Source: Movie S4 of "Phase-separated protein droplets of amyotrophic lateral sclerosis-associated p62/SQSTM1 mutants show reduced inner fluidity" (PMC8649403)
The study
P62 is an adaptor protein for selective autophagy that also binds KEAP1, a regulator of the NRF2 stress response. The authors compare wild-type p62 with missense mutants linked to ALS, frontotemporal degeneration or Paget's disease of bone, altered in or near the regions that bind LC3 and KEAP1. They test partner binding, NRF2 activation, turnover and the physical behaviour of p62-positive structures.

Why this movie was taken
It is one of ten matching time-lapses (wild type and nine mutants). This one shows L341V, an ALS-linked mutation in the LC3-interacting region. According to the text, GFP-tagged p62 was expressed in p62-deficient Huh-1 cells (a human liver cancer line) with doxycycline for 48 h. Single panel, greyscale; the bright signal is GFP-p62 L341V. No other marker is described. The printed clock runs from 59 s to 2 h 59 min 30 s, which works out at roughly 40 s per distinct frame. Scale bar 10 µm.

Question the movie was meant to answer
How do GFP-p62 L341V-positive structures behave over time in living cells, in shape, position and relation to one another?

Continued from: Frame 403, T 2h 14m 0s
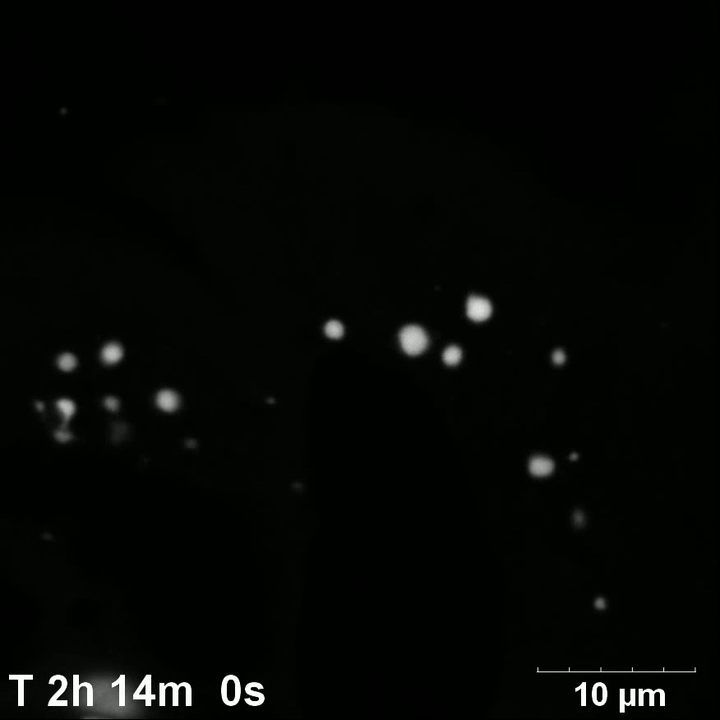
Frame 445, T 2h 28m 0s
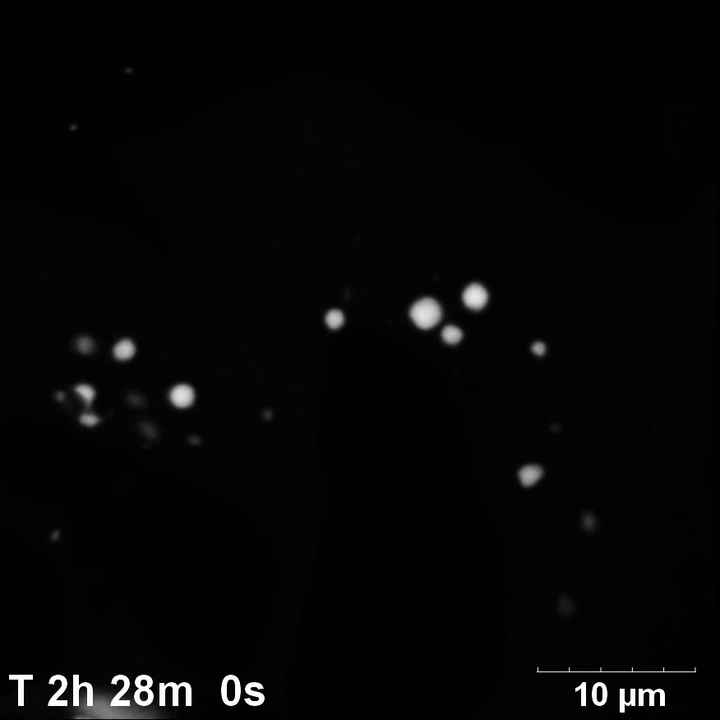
The small p62 L341V body has probably coalesced with the large one below it in the right-hand cell. The corner rounds away by about 2 h 16.5 min and the large body then stays smooth and round, about 1.6 µm across. The small one does not reappear in 14 min, so overlap is now less likely. Rounding took minutes rather than the usual 15, as expected when a viscous droplet absorbs a much smaller one.

The largest body moves about 1.9 µm and closes on both neighbours, from about 4.6 to 3.3 and 2.6 to 2.1 µm between centres, without touching either; uneven cytoplasmic flow or transport probably brings them together. The lower oval swings obliquely again, then tapers, suggesting turning plus deformation.

In the left-hand cell, the crescent and the body below shift together at constant spacing, about 1.7 µm. They seem to edge a dark space, perhaps a vesicle that p62 wets, but this is a guess.

The nine expected right-hand bodies remain, some blurred, so no clearance is evident.

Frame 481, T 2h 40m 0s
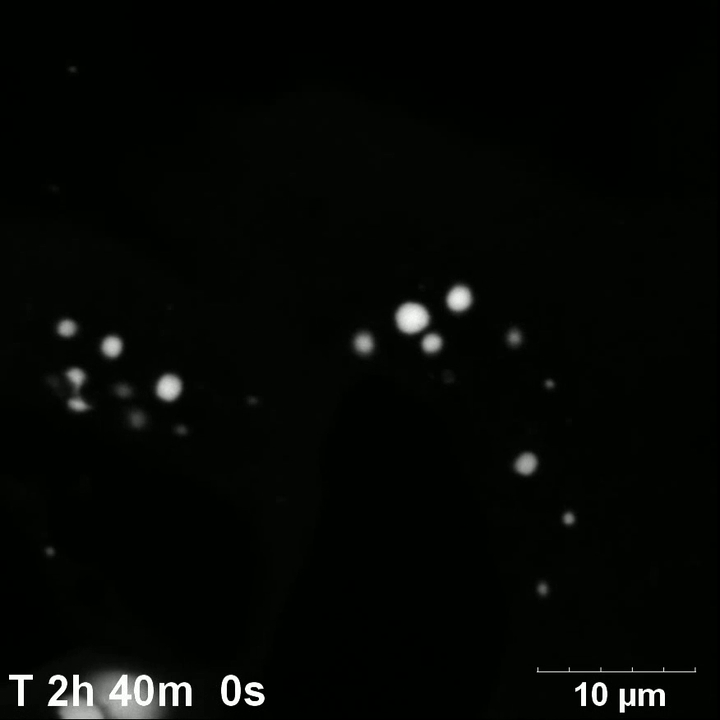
The largest p62 L341V body again comes close to a neighbour without coalescing. Its centre and that of the small body beneath it close from about 2.2 to 1.8 µm by 2 h 34 min, leaving almost no gap, then part to about 2.0 µm. Fusion probably needs true contact at the same depth, long enough for p62 networks to link.

In the last few minutes, the right-hand cell shifts bodies over the retreating tip of the probable nucleus. The outermost body moves fastest and ends about 3.5 µm from the largest, having started at 5.8 µm, probably through cell shape change and local flow. The lower oval swings through several orientations, then looks nearly round, favouring turning.

All nine bodies persist; the lower ones sharpen, so their dimming was defocus, not clearance.

In the left-hand cell, the crescent pair remains linked by a thin bridge, supporting a connected cluster or partial gel. The much brighter material at the lower edge, in view since about 2 h, spreads further in; it is probably another cell with more GFP-p62.

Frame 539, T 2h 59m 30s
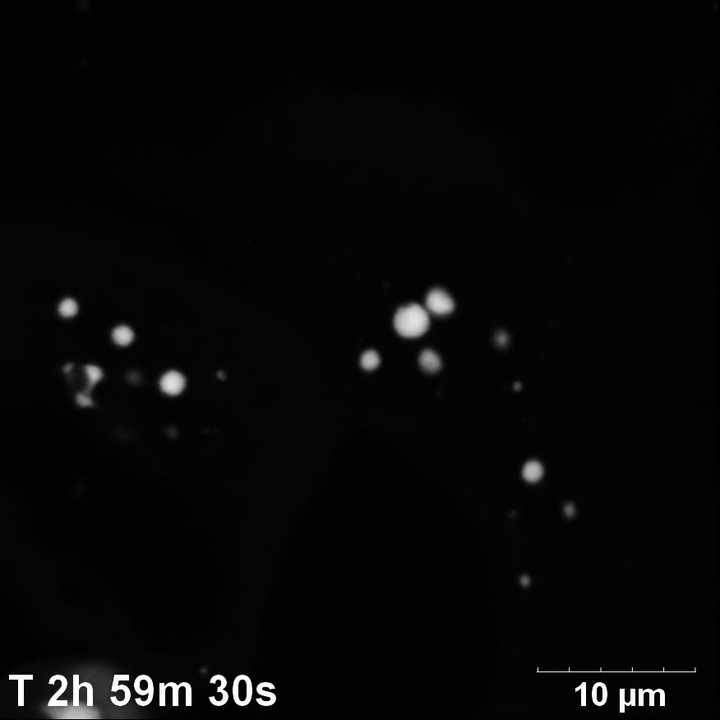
The largest p62 L341V body again draws a neighbour in without completing fusion. Its upper neighbour closes from about 3.2 to 2.1 µm between centres and ends apparently in contact, but a notch remains. As they near, that neighbour lengthens from about 2 h 49 min and is bean-shaped by 2 h 54.5 min. At about 2 h 55 min the largest also stretches alongside it, from about 2.1 to 2.4 µm long, and both become plumper within about 3 min. Two bodies changing shape together favours squeezing of soft condensates by the cytoplasm over each one turning.

The small body beneath stays almost touching for about 10 min, then parts to about 2.7 µm, so lingering nearby is not enough; a thin cytoplasmic layer or depth offset probably prevents p62 networks linking.

In the left-hand cell, the crescent pair and its fainter third lobe keep their arrangement around a dark space. This is compatible with the guess that p62 coats a vesicle or other inclusion, though no membrane marker tests it.

All nine right-hand bodies persist. The once-notched left-hand body, already blurred, nearly vanishes in the last few minutes, but defocus could explain it. Across three hours, slow fusion is well supported and clearance is not shown; persistence alone cannot be tied to weakened LC3 binding.

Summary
P62 L341V condenses into micrometre-sized bodies beside the probable nucleus. In other work, PB1-driven filaments cross-linked by ubiquitin build such bodies, and the LC3-interacting region couples them to autophagosomes. Here the bodies persist, drift and occasionally coalesce. In the right-hand cell, a small body joins a larger one at about 6–9.5 min, and another small pair probably merges then too. Further fusions follow at 33–48 min, 1 h 2 min–1 h 18 min and 1 h 47 min–2 h 3 min, and probably one at 2 h 12–16 min. In the left-hand cell one occurs at 59 min–1 h 11 min, and probably one from about 23 min. Pairs of similar size take about 15 min to round up, which suggests a very viscous fluid. Fusion makes the bodies fewer and the largest one bigger: the right-hand cell goes from about fourteen visible bodies to nine, although one more enters the field, and its largest reaches about 2 µm. Most bodies move with the probable nucleus while the neighbouring cell often does not, so whole-cell movement probably carries them, with local flow or transport adding independent shifts. Dimming was often reversed, so focus explains it better than loss; one blurred left-hand body fades at the very end without time to recover.

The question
The movie answers this well for shape, position and contacts. L341V bodies behave as long-lived, mobile, viscous condensates that merge slowly and infrequently. The clearest evidence is the pair from 1 h 2 min to 1 h 18 min, whose merged size fits conserved volume, and the pair from 1 h 47 min to 2 h 3 min, which shortens while broadening. Many approaches fail, including those at 2 h 34 min and 2 h 50–59 min; the last pair is still notched when the movie ends. Single-plane imaging cannot always separate fusion from overlap, or relaxation from turning. No clearance is shown. The matching wild-type movie also shows long-lived bodies that fuse slowly (one pair touching at about 8 min is still oval at 20 min) and end fewer and larger. Slow fusion and persistence are therefore not peculiar to L341V, and without LC3 or lysosome markers they cannot be attributed to weakened LC3 binding.

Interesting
First, fused bodies round slowly, and some later elongate again; at about 2 h 55 min two neighbours stretch together. Soft condensates pulled or squeezed by the cytoplasm fit this, though turning can mimic it. Native p62 bodies in Huh-1 cells are described as low-liquidity gels [PMC7782522], and the authors report reduced inner fluidity in all the disease mutants [PMC11864674]. In the companion photobleaching movies the bleached spot half-refills in about 70 s for L341V and 40 s for wild type, but with one droplet each this is only suggestive. Confidence in slow rounding is fair, in a mutant-specific effect from these movies low. FRAP on many size-matched droplets with fast three-dimensional imaging would test it.

Second, in the left-hand cell, a body that drifts in from the field edge becomes triangular by about 1 h 54 min, then a crescent, with two further lobes around a dark space until the end. It is not the notched body seen at 1 h 21 min, which stays blurred nearby. p62 may be wetting a vesicle, lipid droplet or other inclusion; a clustered gel is the alternative. Confidence is low. LC3, LAMP1 and lipid dyes, or correlative electron microscopy, would identify the space.

Third, bodies linger nearly touching for about 10 min without merging, so something may delay contact, such as cytoskeleton, membrane or a surface layer. Confidence is moderate, since depth offsets could explain it. Three-dimensional imaging, optical-tweezer contact and cytoskeletal drugs would separate these.

